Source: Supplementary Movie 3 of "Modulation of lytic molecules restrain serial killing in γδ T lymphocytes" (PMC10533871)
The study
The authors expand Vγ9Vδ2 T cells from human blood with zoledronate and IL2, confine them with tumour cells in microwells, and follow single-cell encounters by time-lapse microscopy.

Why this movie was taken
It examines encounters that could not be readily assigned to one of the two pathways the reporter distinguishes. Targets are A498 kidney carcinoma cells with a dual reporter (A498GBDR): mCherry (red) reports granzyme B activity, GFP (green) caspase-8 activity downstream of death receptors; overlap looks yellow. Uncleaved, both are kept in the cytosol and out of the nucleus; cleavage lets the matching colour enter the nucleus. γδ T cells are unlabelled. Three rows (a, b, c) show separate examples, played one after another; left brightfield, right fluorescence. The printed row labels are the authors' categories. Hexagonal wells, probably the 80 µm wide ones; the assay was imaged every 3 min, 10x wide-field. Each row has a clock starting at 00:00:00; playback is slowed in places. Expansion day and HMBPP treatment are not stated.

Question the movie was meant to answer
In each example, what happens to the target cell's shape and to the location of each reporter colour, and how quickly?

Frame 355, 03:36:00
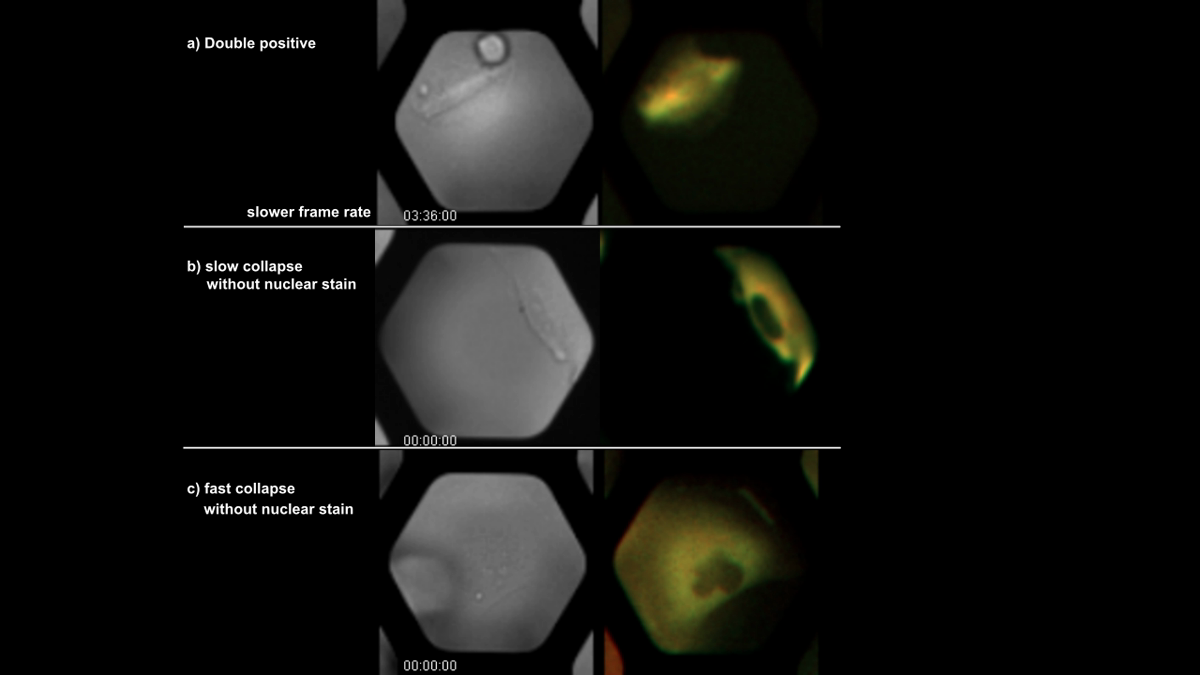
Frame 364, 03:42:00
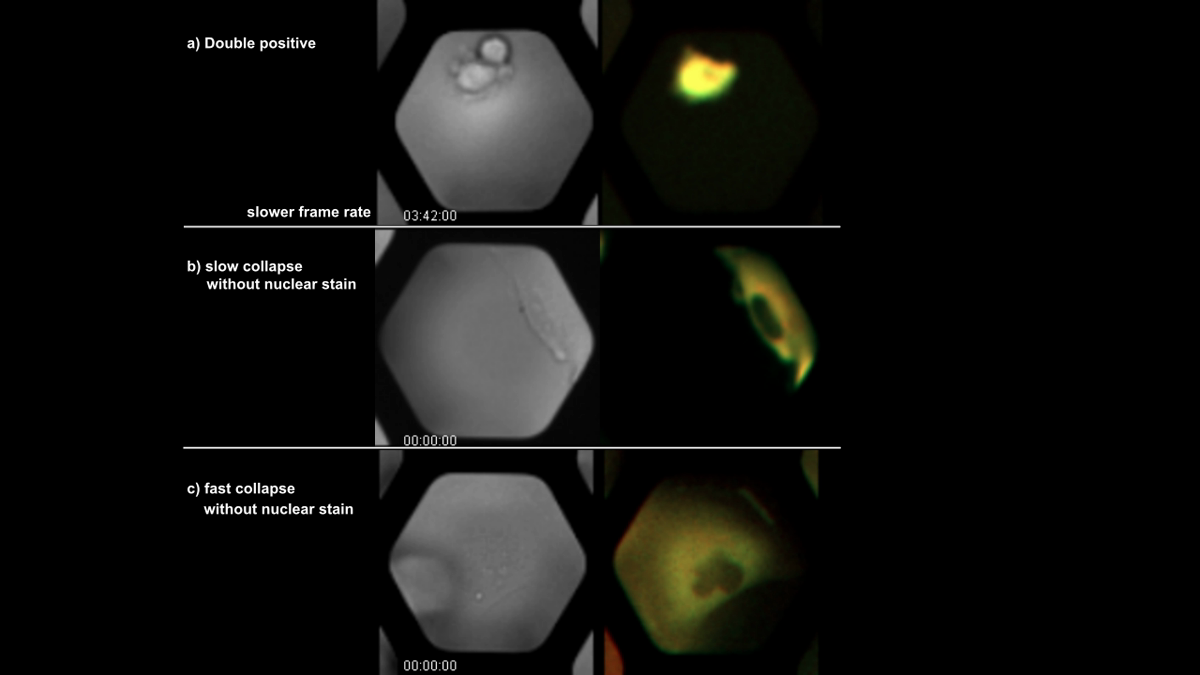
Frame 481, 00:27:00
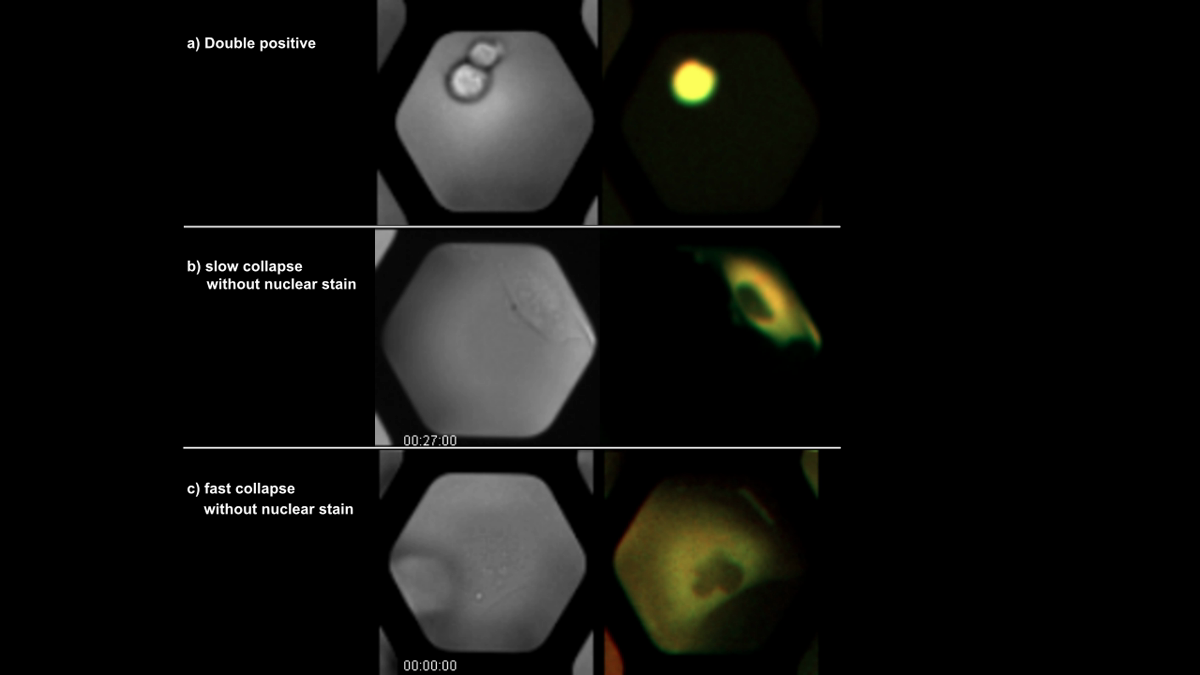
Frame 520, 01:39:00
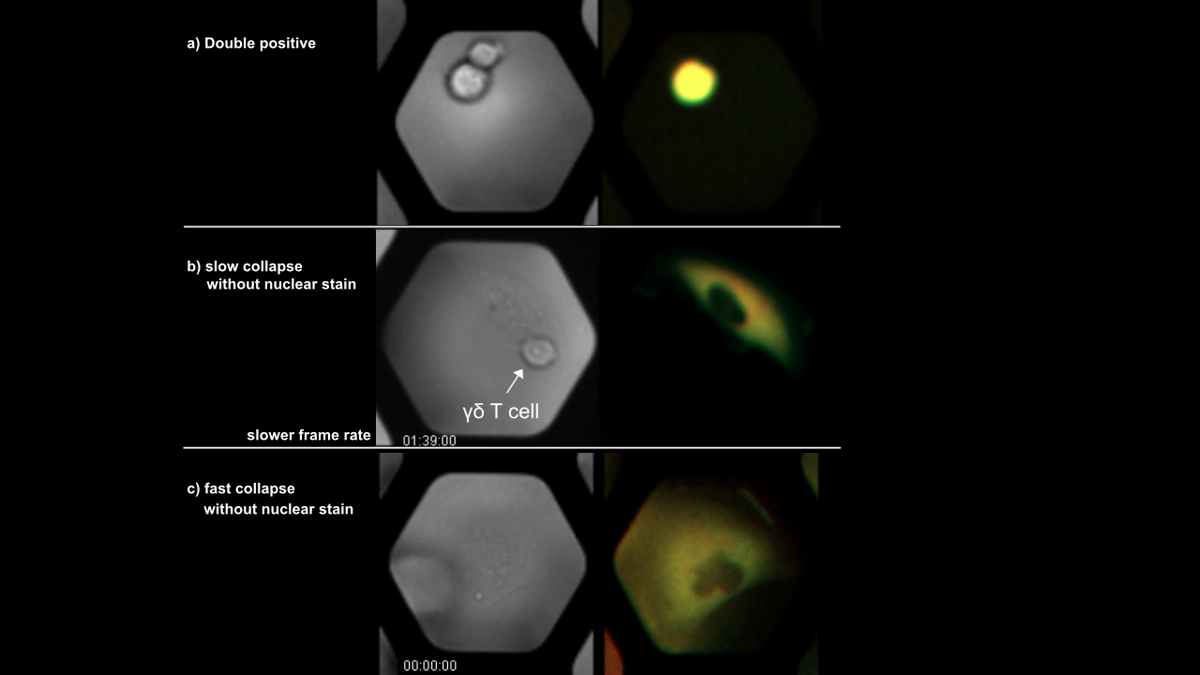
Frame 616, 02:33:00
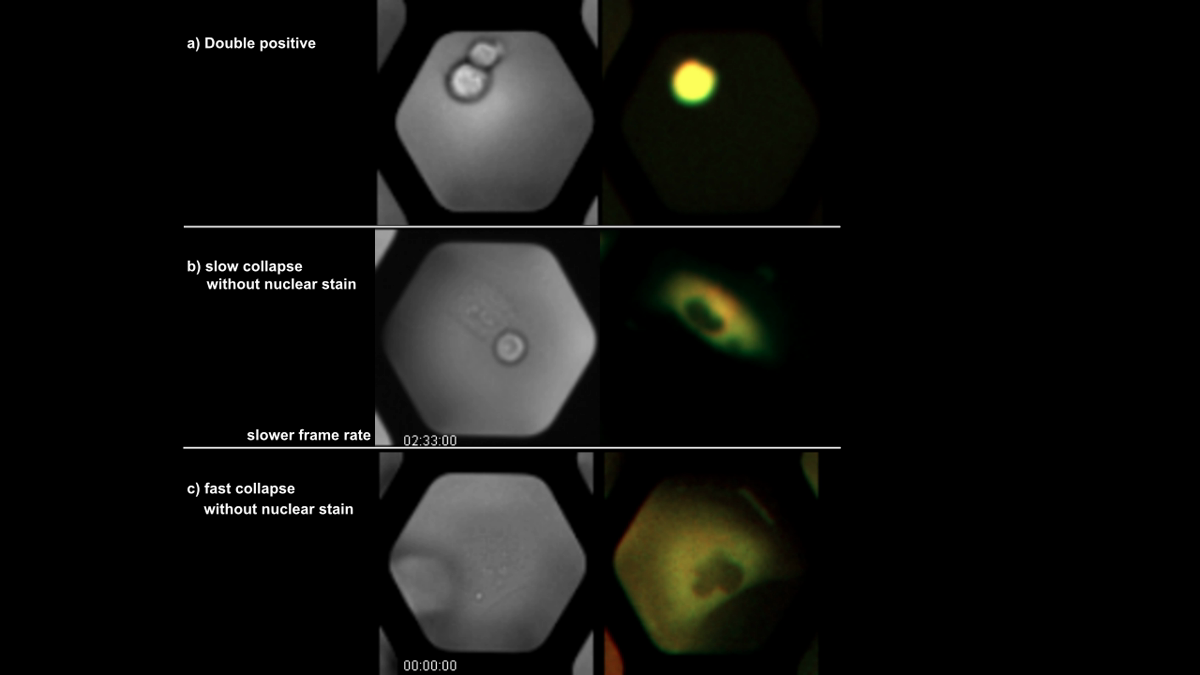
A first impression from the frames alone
T-cell indentation of the target appears within a few minutes of reporter entry into the nucleus. Seen: in a, the nuclear gap starts to fade at 03:24 and a reporter-free notch appears at the T cell from 03:27. In b, the T cell had been rounded at the target's margin for about an hour. A reporter-free hole then appears under it at 02:42 (sharp by 02:48), just as nuclear filling begins. So two events, one at the membrane and one at the nucleus, start nearly together in both cells after very different waits. Known: cytotoxic T cells exert synaptic force, and force can potentiate perforin. Inference: the push may mark the effective hit, or may strain the nuclear envelope. Alternatively, early injury may soften the cortex so that the T cell sinks in. The background does not mention this link, and the notch could serve as a label-free timestamp of the hit.

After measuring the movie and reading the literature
Killer-cell dents do not reliably mark the hit
A dark dent where a killer T cell presses on a tumour cell coincided with reporter entering the nucleus in 2 of 5 filmed encounters, but one tumour cell was dented without its nucleus filling and another filled with no visible dent, so the dent is not a reliable time stamp of the lethal hit.

The test that matters, onset timing across many encounters with depth, force and perforin readouts, cannot be run on these movies. Five encounters can be scored: two fit the proposed link, one has no discrete dent onset, and two go against it.

A first reader saw a reporter-free dent form under the γδ T cell as reporter entered the target nucleus. In row b this is largely right. The T cell waited at the target margin for about an hour and shifted inward around 02:39. Reporter beneath it then vanished: red fell from 36 to 2 grey levels by 02:48 and the green hole-to-surround ratio from 0.76 to 0.19 by 02:51. Nuclear filling accelerated in those minutes, but a slow red rise, 0.05 to 0.12, had begun by 02:21-02:33.

In row a the T-cell spot was dark throughout, and the target beside it brightened steadily from 03:03 to 03:36. The notch outline is faint at 03:15, while the nucleus changes from 03:24. The apparent onset is gradual contrast.

Movie 1a fits: a hole by 00:03 and strong nuclear red by 00:06, judged by eye, with the order unresolved. Movie 2c does not. Holes near the T cell reach 0.30-0.36 in green while nuclear green stays 0.24-0.36, and the target remains, under the authors' caption 'Contact without killing', to 14:00. Its holes are near the cell edge and shallower in red than row b's, and its nuclear green later rises to 0.46 while red does not, so this counterexample is good but single. In Movie 5a the nucleus fills without a comparable hole, again by eye.

Seen: reporter gaps at T cells, which in these encounters neither always accompany nor always predict nuclear filling. Inferred: the gap arises by geometry, where thick target cytoplasm abuts or wraps an unlabelled cell, and may sharpen as a damaged target rounds. Untested: whether row b's abrupt sinking is an active, injurious push, a result of earlier injury, or incidental.

The source passages, Figs 3 and 5 and the supplement text read do not mention dents; Supplementary Fig. 3 images were not viewed. The nearest opened paper, PMC8410835, already shows perforin-linked nuclear envelope damage after T-cell contact, and force is reported to aid perforin. What remains new is a small descriptive case, so interest is low.

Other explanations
1. Injury first: a damaged target softens, thickens or flows round the T cell (about 20%; can add to geometry). For: nuclear creep before the hole in row b, condensation of target in row a. Against: Movie 2c holes without death. Untested.
2. Push as effective hit or as strain on the nuclear envelope (about 10%). For: timing in row b and Movie 1a, 2 of 5 encounters. Against: Movie 2c (hole, no filling), Movie 5a (filling, no hole seen), row a (no discrete onset), slow earlier nuclear rise in row b. In Movie 1a the order is unresolved, because the nucleus may already be changing at 00:03. No force or perforin readout.
3. Purely optical shadow of a T cell lying above (about 5%). Near-zero red in row b and the rimmed notch in row a argue against it, but depth is unknown.
Bleaching and splicing do not explain a hole that appears at the T cell in both colours.

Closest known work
Nearest opened: PMC8410835 (keyword passages). Same: cytotoxic T-cell contact followed by perforin-linked pores and reversible nuclear envelope rupture seen as NLS-GFP leakage. Differs: CD8 T cells, melanoma, no dent timing in the passages read. 
PMC10869718 (keyword passages; abstract): mechanical force contributes to perforin pore formation; differs: concerns cell softness.
PMC9184626 (abstract only): mechanically active integrins guide lytic secretion.
PMC7505973 (listing only) cites work on actin protrusions enhancing killing; original not opened.
Left as new: only the description of T-cell-sized reporter gaps beside nuclear filling in γδ T-cell encounters; the proposed timing link does not hold across the five encounters.

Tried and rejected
Row c: contrast under the two T cells was shallow and unchanging at 00:15-00:27 (left about 0.8, right at the cell edge about 0.6), then collapse between 00:27 and 00:30; onset not resolvable, not counted. The first Movie 5a montage was wrongly cropped and redone. Movie 2a gave no clear T-cell notch in sampled frames, not counted. The local-minimum search in row b wandered to the target edge or elsewhere before 02:42, so the fixed T-cell position was used for timing. Cross-correlation of onsets over many encounters could not be run: too few encounters.

